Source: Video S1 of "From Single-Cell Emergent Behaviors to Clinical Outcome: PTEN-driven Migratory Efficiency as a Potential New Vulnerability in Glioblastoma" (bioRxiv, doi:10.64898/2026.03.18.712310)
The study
The authors grow primary cultures from glioblastomas removed at surgery from 30 patients, film the cells alive, outline and track each one by computer, and measure how it moves and what shape it has. They compare cultures with each other, with normal human astrocytes, and with clinical and molecular data from the patients.

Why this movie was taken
It is the representative raw recording behind the single-cell tracking. Primary glioblastoma cells were seeded sparsely (about 100,000 per 35 mm glass-bottom dish), left to adhere overnight, and filmed at 37 °C and 5% CO2. No drug treatment is mentioned. Single-panel, unlabelled phase contrast, 10x air objective, no fluorescent marker; grey levels show optical contrast only. One frame every 5 min, 220 frames, about 18 h; no printed clock or scale bar. Which patient's culture is shown is not stated. The text does not explain the straight rows of dark dots crossing the field.

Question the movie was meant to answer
How do individual glioblastoma cells move and change shape over 18 h when they are not confluent?

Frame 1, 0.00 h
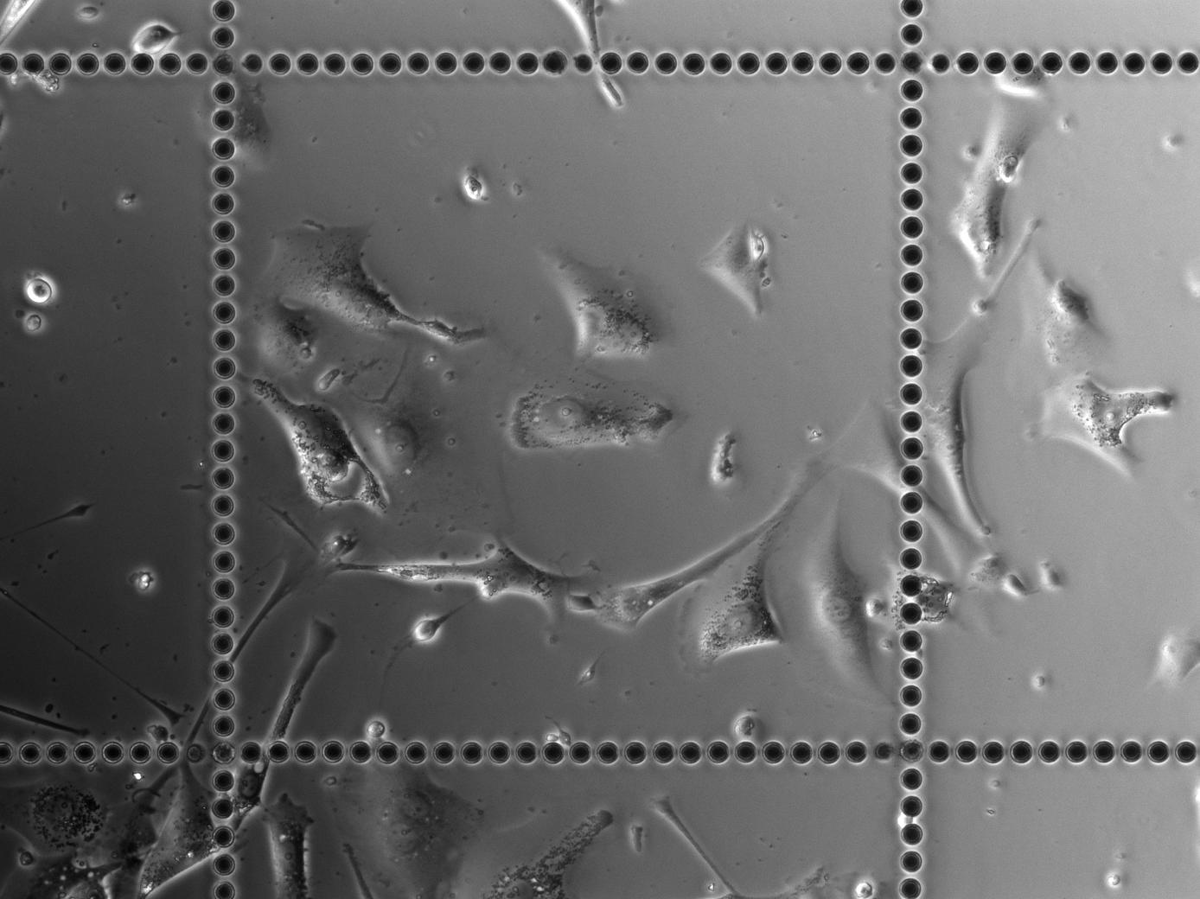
These are primary glioblastoma cells, tumour cells of glial character cultured from a patient, spread sparsely enough on glass that each can crawl largely on its own. In adherent cells generally, Arp2/3-driven actin polymerisation pushes a flat lamellipodium forward, integrin adhesions grip the substrate, and myosin II contraction pulls in the rear; microtubules help keep that polarity. The movie asks how individual cells use this machinery over 18 h, and how far their shape and movement differ.

After overnight adhesion most cells are attached and many are already polarised, but in different forms. Some are broad and so thin that they barely contrast with the glass, with the nucleus and nucleolus visible. Others are drawn into spindles, and one broad cell narrows into a long tail, probably a rear still held by adhesions, though a single frame cannot give direction. Two elongated cells nearly meet end to end in the lower centre, so contacts may also steer movement. Dark granules packed around many nuclei are probably lysosomes, lipid droplets or other vesicles. A few small, bright, rounded bodies are poorly attached, dying or possibly dividing cells. The regular rows of dots are probably a grid marked on the dish, a useful fixed reference for displacement.

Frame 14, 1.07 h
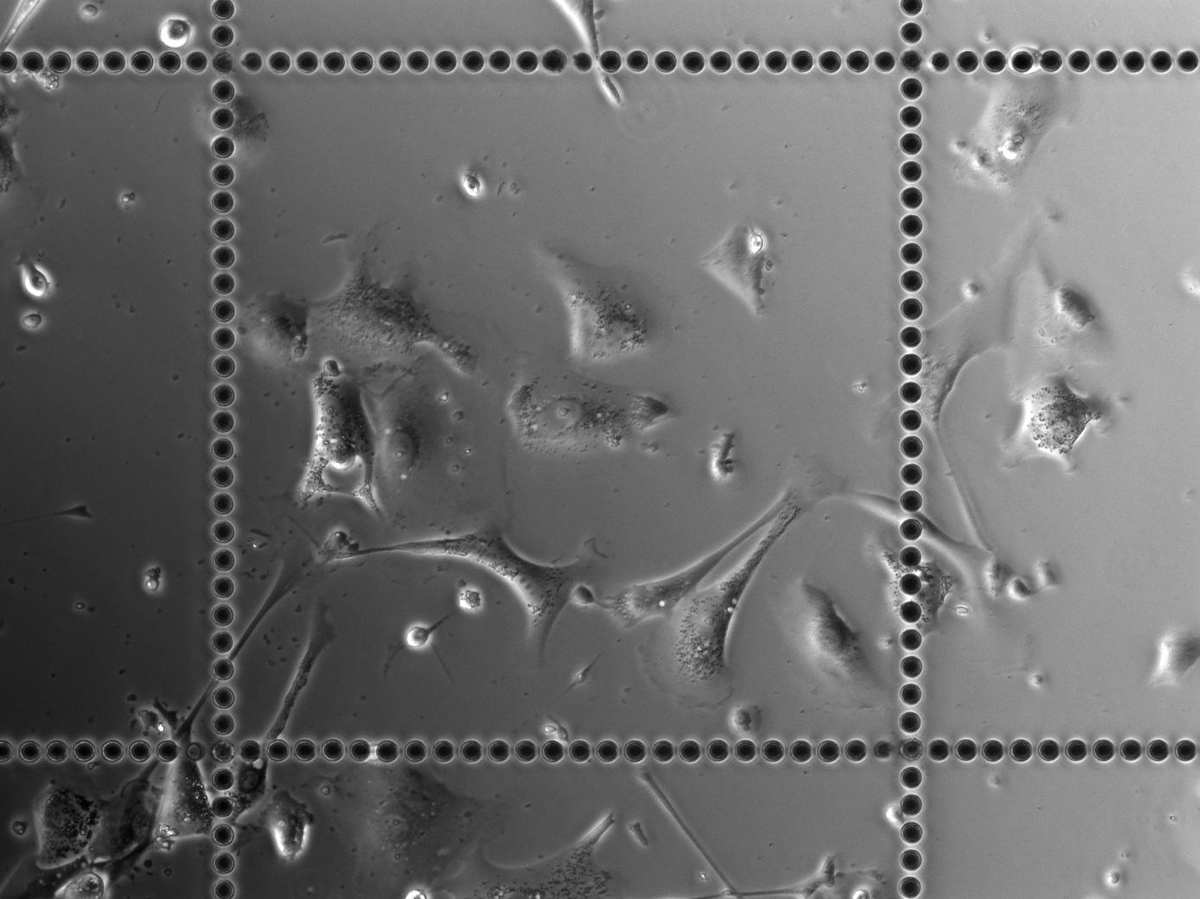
Within an hour, several cells rebuild their polarity while others hardly move, so the culture already differs in activity. A granular cell beyond the right-hand grid line withdraws its arms, narrows into a spindle, contracts into a compact body by about 0.7 h, then puts out short protrusions in several directions. That order suggests myosin-driven contraction and adhesion release, followed by renewed actin-driven spreading.

The neighbouring crescent-shaped cell shows clearer directional movement: its body advances toward a broad, thin front while its far end stays anchored, stretching the rear into a long tail. Adhesions there are probably releasing more slowly than the front advances. Nearby, a thin fan-shaped lamella collapses into a narrow band.

One earlier reading needs correcting: the upper-left cell's "tail" was probably not its rear, because the granular body moved toward it while the broad opposite edge retracted, leaving thin strands. Two granular cells in the centre stay nearly in place.

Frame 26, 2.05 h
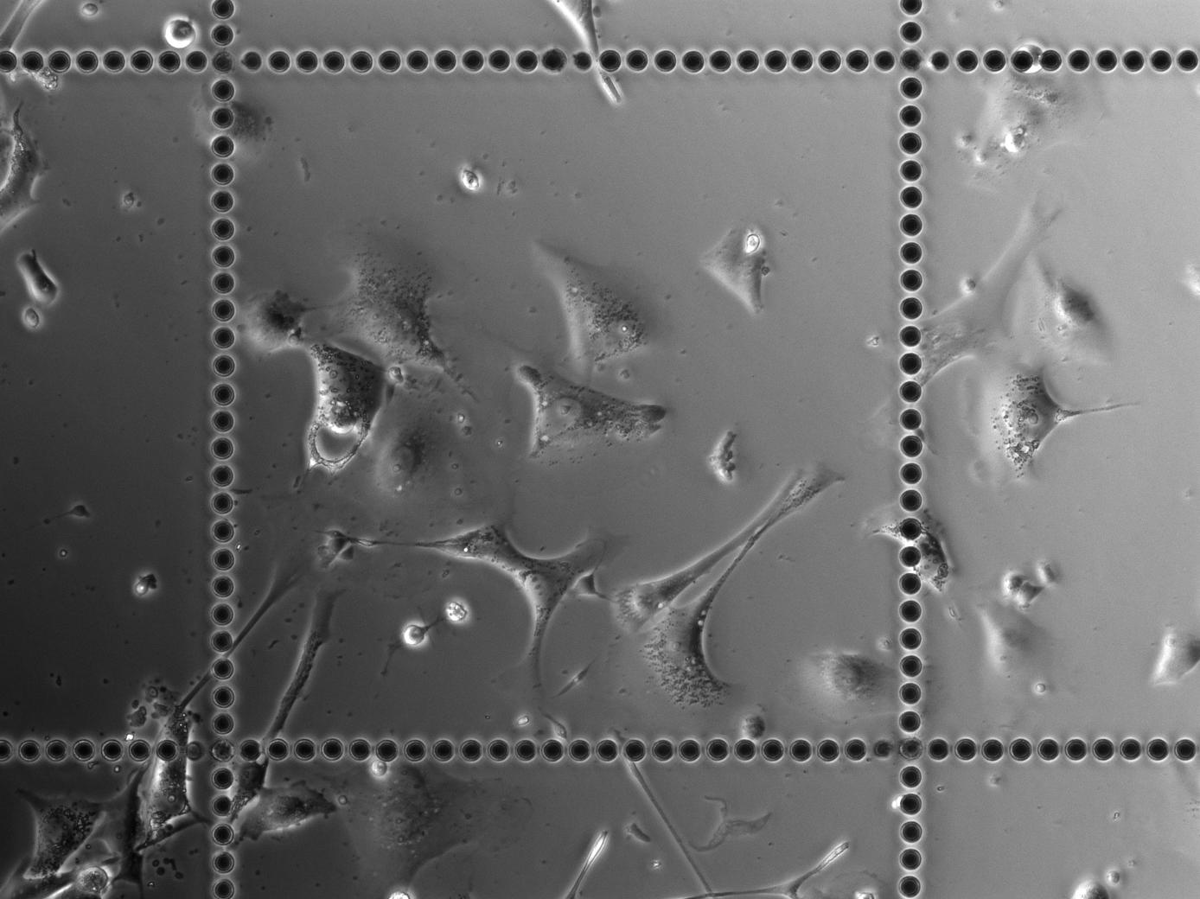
Retraction and renewed spreading now separate into slow and fast phases. The crescent cell keeps widening its thin front away from its anchored tail, which stays straight and taut until about 1.73 h, shrinks to a stub by 1.89 h and is gone by 2.05 h. That abrupt loss fits rear adhesions failing under accumulated tension, with stored elastic recoil and myosin contraction pulling the tail in.

The band-like cell beside it loses contact with the tip of the paired spindle cells by about 1.4 h, shortens into a thick, bright body, then flattens into a thin, broad cell by 2.05 h. Contact might have triggered this retraction, but one encounter cannot show it.

The granular cell that had protruded in several directions now has one thin process opposite a broad, faint lamella. Its body shifts slightly toward the lamella, so the process is probably its rear. The two central granular cells reshape their edges but barely travel.

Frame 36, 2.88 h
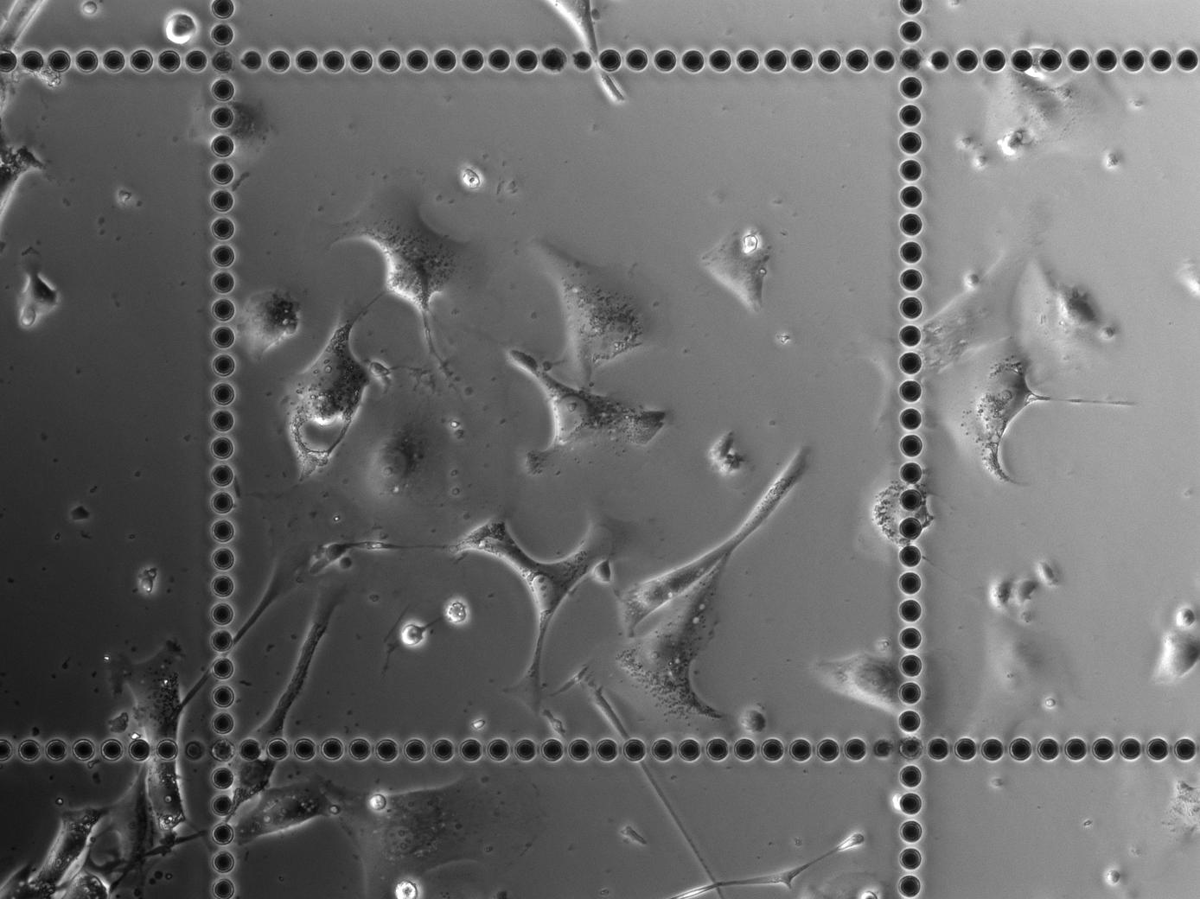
The upper-left cluster is breaking up as its cells polarise separately. From about 2.2 h the broad granular cell draws in its sides and narrows its lower end into a tail. Meanwhile its fan-shaped front spreads away from its neighbours, and the body follows. This fits front actin assembly coupled to myosin-driven contraction at the sides and rear. A thin strand still links it to the dark cell below, probably a retraction fibre or adhesive tether. The compact cell beside them separates and flattens out.

Beyond the right-hand grid line, the granular cell's body moves farther from its straight, anchored process and curves into a crescent, which strengthens the reading of that process as its rear.

The lower central granular cell mainly contracts: its margin bows inward between arms that hold their positions, as expected when tension pulls a membrane edge between firm adhesions. The branched cell below it stays nearly in place, so strong shape polarity does not guarantee travel.

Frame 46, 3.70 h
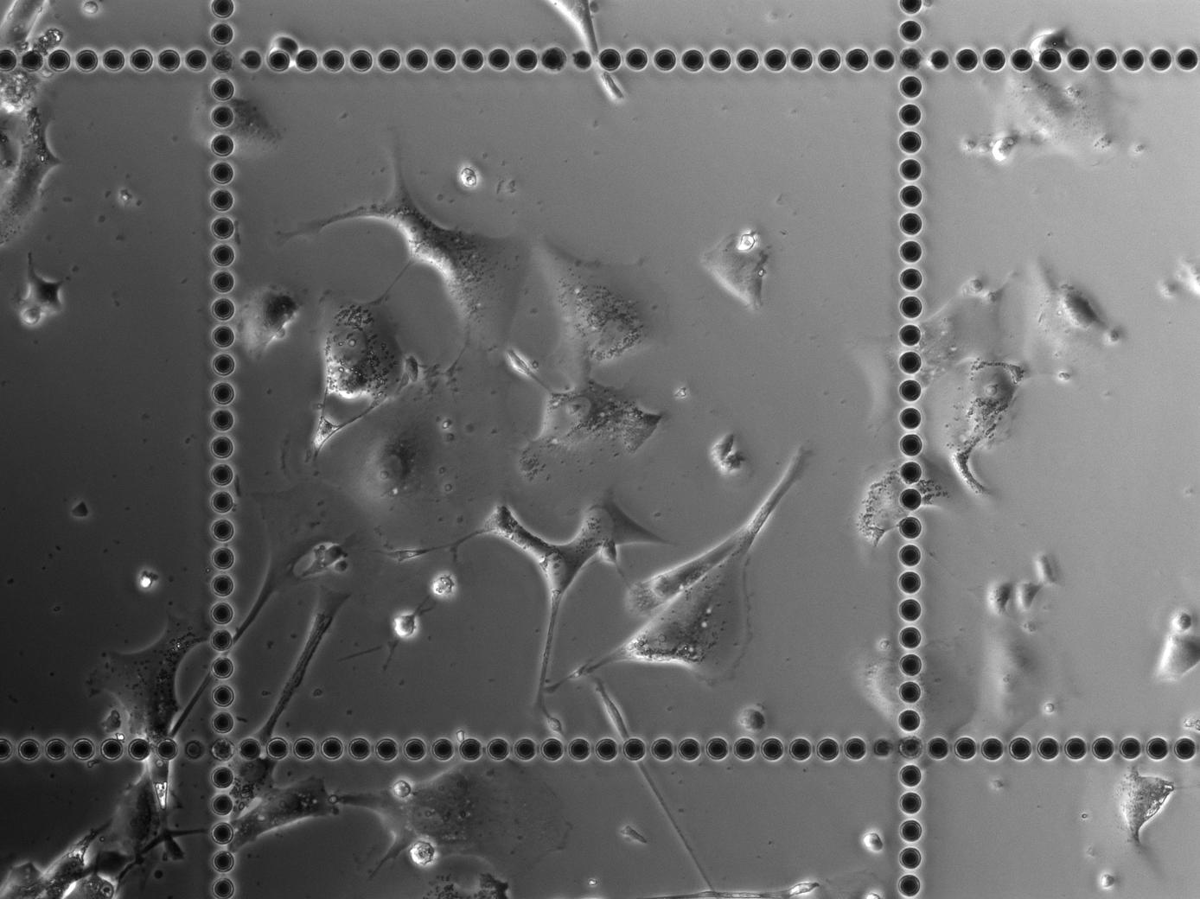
Several cells now reorient rather than persist, as old fronts collapse and new lamellae form elsewhere. The upper-left granular cell overturns the front–rear assignment made at 2.88 h. Its upper fan draws into two narrow arms, while a broad, thin lamella spreads past its former tail toward the central cells. Rac-driven actin assembly has probably shifted there as myosin tension narrows the old front. Its dark neighbour pulls its granular body together, stretching the strands around a cell-free gap down to a still-anchored tip.

Beyond the right-hand grid line, the anchored process holds until about 3.53 h and is gone by 3.70 h, but the body advances little and the curved lower arm already present at 2.88 h remains. Rear release alone therefore does not ensure travel. The granular cell under the long spindle retracts its lower tip between 3.29 and 3.45 h, then extends a pointed process sideways.

The lower central granular cell flattens again, its nucleus becoming clear, so its earlier contraction was reversible.

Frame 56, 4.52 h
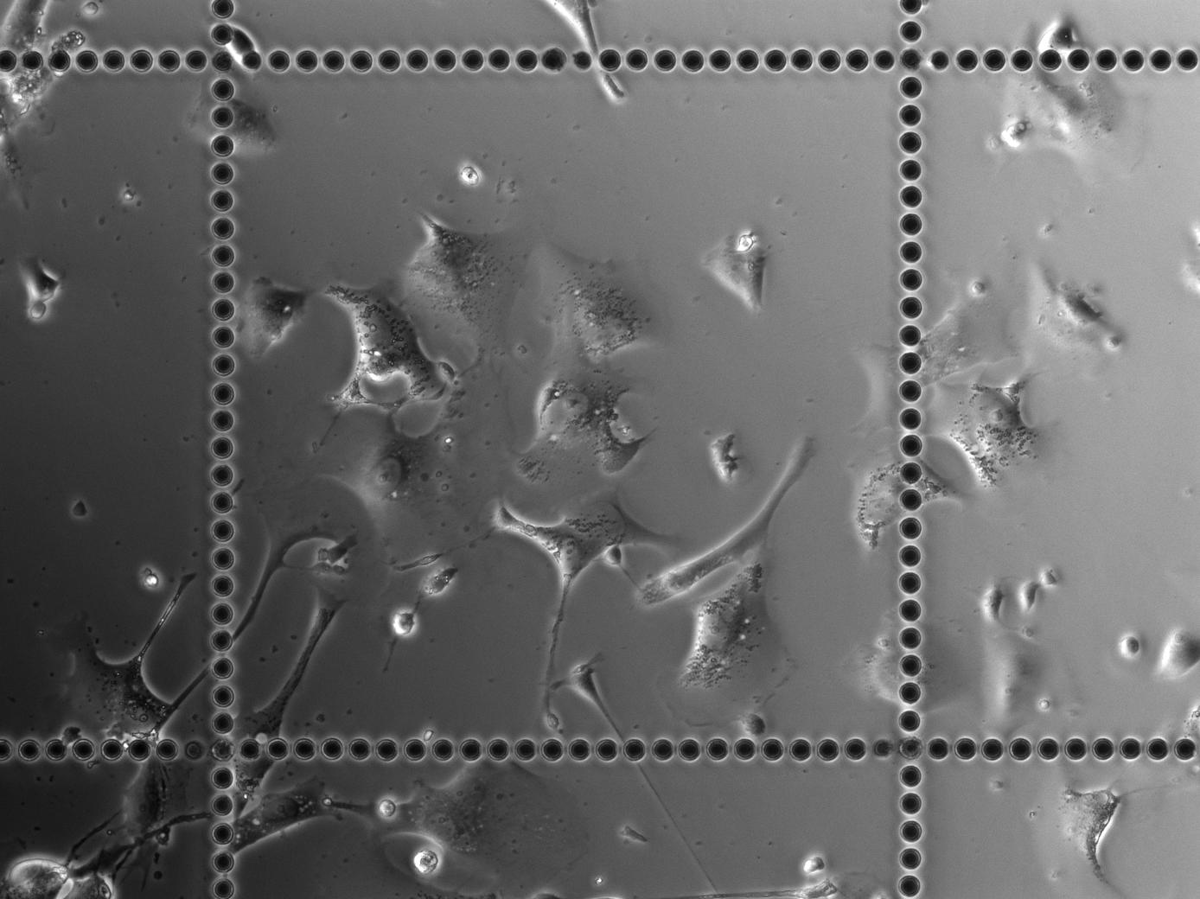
Rear withdrawal now completes some of the turns begun earlier. The upper-left granular cell keeps its thin lamella toward the central cells, while its two former-front arms shorten rapidly between about 3.95 and 4.27 h, leaving one short spike by 4.52 h. Its granular body advances and flattens, supporting the polarity reversal: adhesions there probably disassembled under myosin tension. The strand to its dark neighbour is lost by 4.27 h. That neighbour stretches an arm up to the small cell by the grid line, its sides bowing inward between anchored points.

Beyond the right-hand grid line, the granular cell takes in its curved lower arm by moving toward it: from 3.53 to 4.52 h its nucleus advances about one grid-dot spacing in that direction, and granular cytoplasm fills in beside the arm. The arm therefore marked a site of advance rather than a trailing rear.

The sideways process of the cell under the long spindle was transient. It retracts by 4.11 h, and the cell spreads broadly on the opposite side, away from the spindle. The lower central cell loses its stiff-looking upper process and forms a curved notch on the opposite edge, yet stays put, remodelling without travelling.

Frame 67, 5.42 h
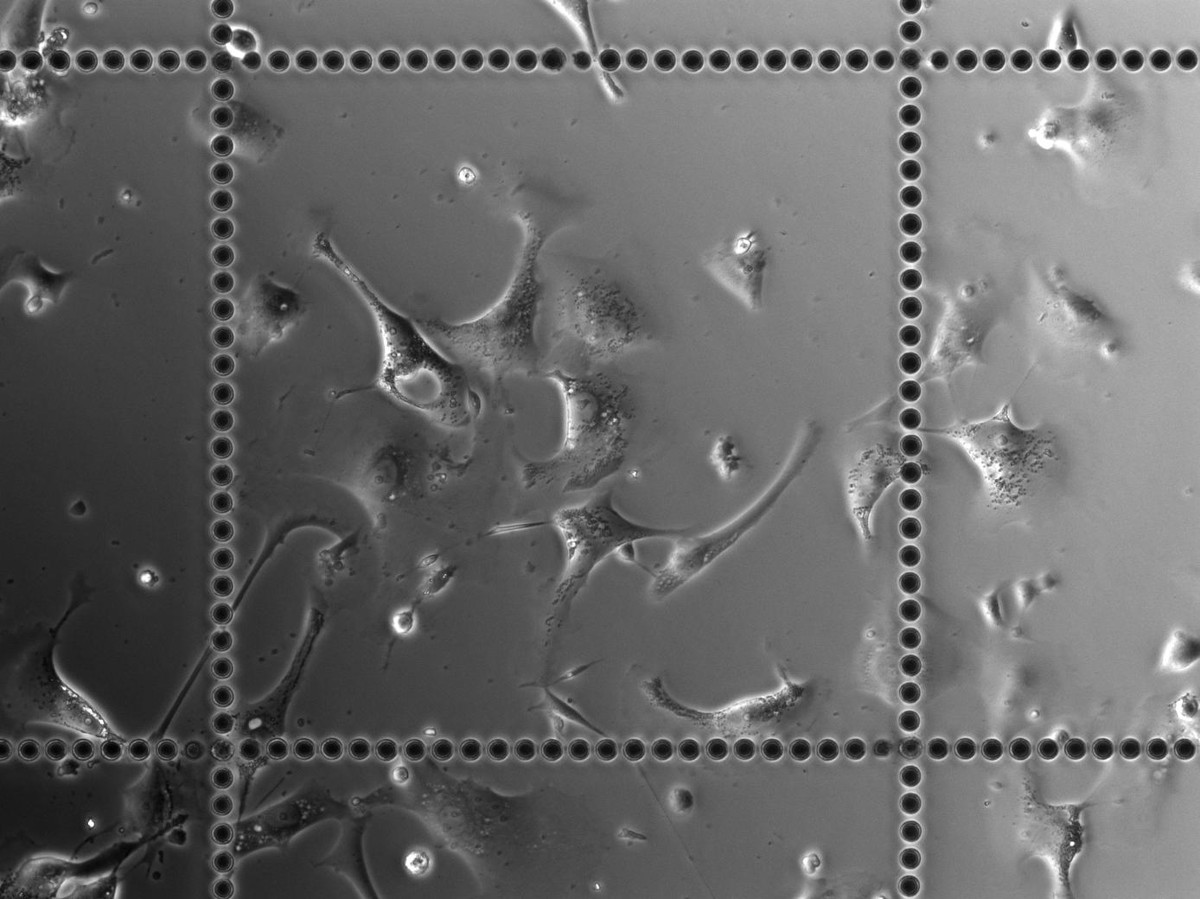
Cells now pull away from anchored ends and redraw their fronts. The granular cell under the long spindle gives the clearest travel: from 4.68 h its body narrows and moves away while its rear is drawn into a thin tail reaching the spindle, and it spreads into a crescent. The tail gives way between 5.10 and 5.26 h, so myosin tension probably overcame the last adhesions there. Whether these held to the spindle cell or to the glass is unclear.

The upper-left granular cell again revises its polarity: its spike disappears and by 4.85 h it sends a new process upward, which fans out at the tip while the lower lamella remains. The reversal noted earlier therefore became a two-ended state, probably with competing Rac-active fronts. Its dark neighbour lengthens its arm past the small cell.

The lower central cell fills its notch by about 5.10 h while its opposite edge bows inward, suggesting contraction has switched sides. The branched cell withdraws one arm, leaving straight retraction fibres.

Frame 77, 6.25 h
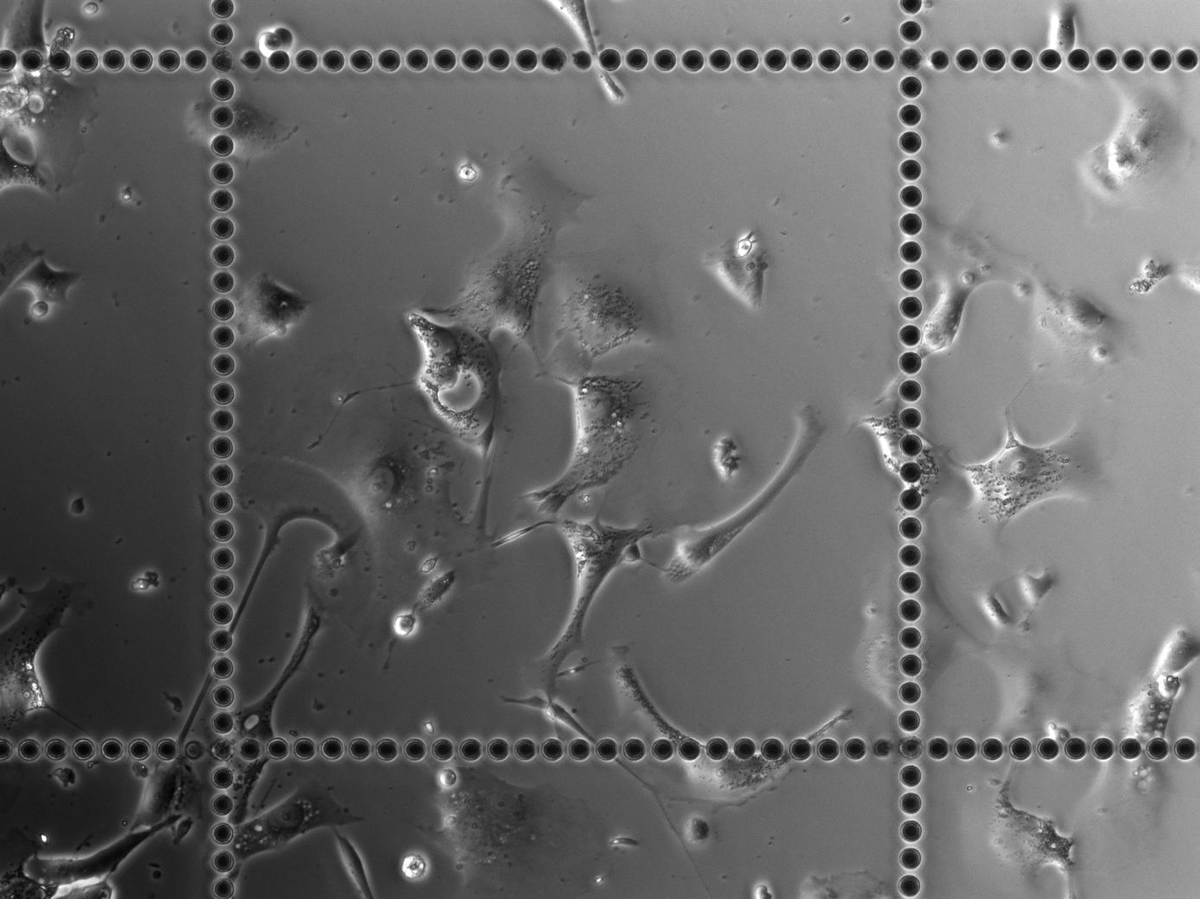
Polarity conflicts resolve here by one end winning. The upper-left granular cell settles its two-ended state: its upper fan broadens, its body moves up and its lower side narrows to thin strands, so front assembly probably now outcompetes the lower lamella.

Its dark neighbour keeps stretching its long arm until about 6.08 h as its body shifts the other way, while a thin process grows from its opposite end after about 5.84 h. The arm then collapses within about 10 min, leaving a thick, bright corner. Such speed fits adhesion failure, with elastic recoil and myosin contraction pulling it in. The extending arm therefore never became a lasting front.

The crescent cell, formerly under the long spindle, travels steadily with its convex edge leading and two arms trailing from a concave rear. Its body crosses the grid row, so the dots do not block it. The branched cell narrows its lower arm by 6.00 h and shortens its side arm by 6.25 h, but barely travels.

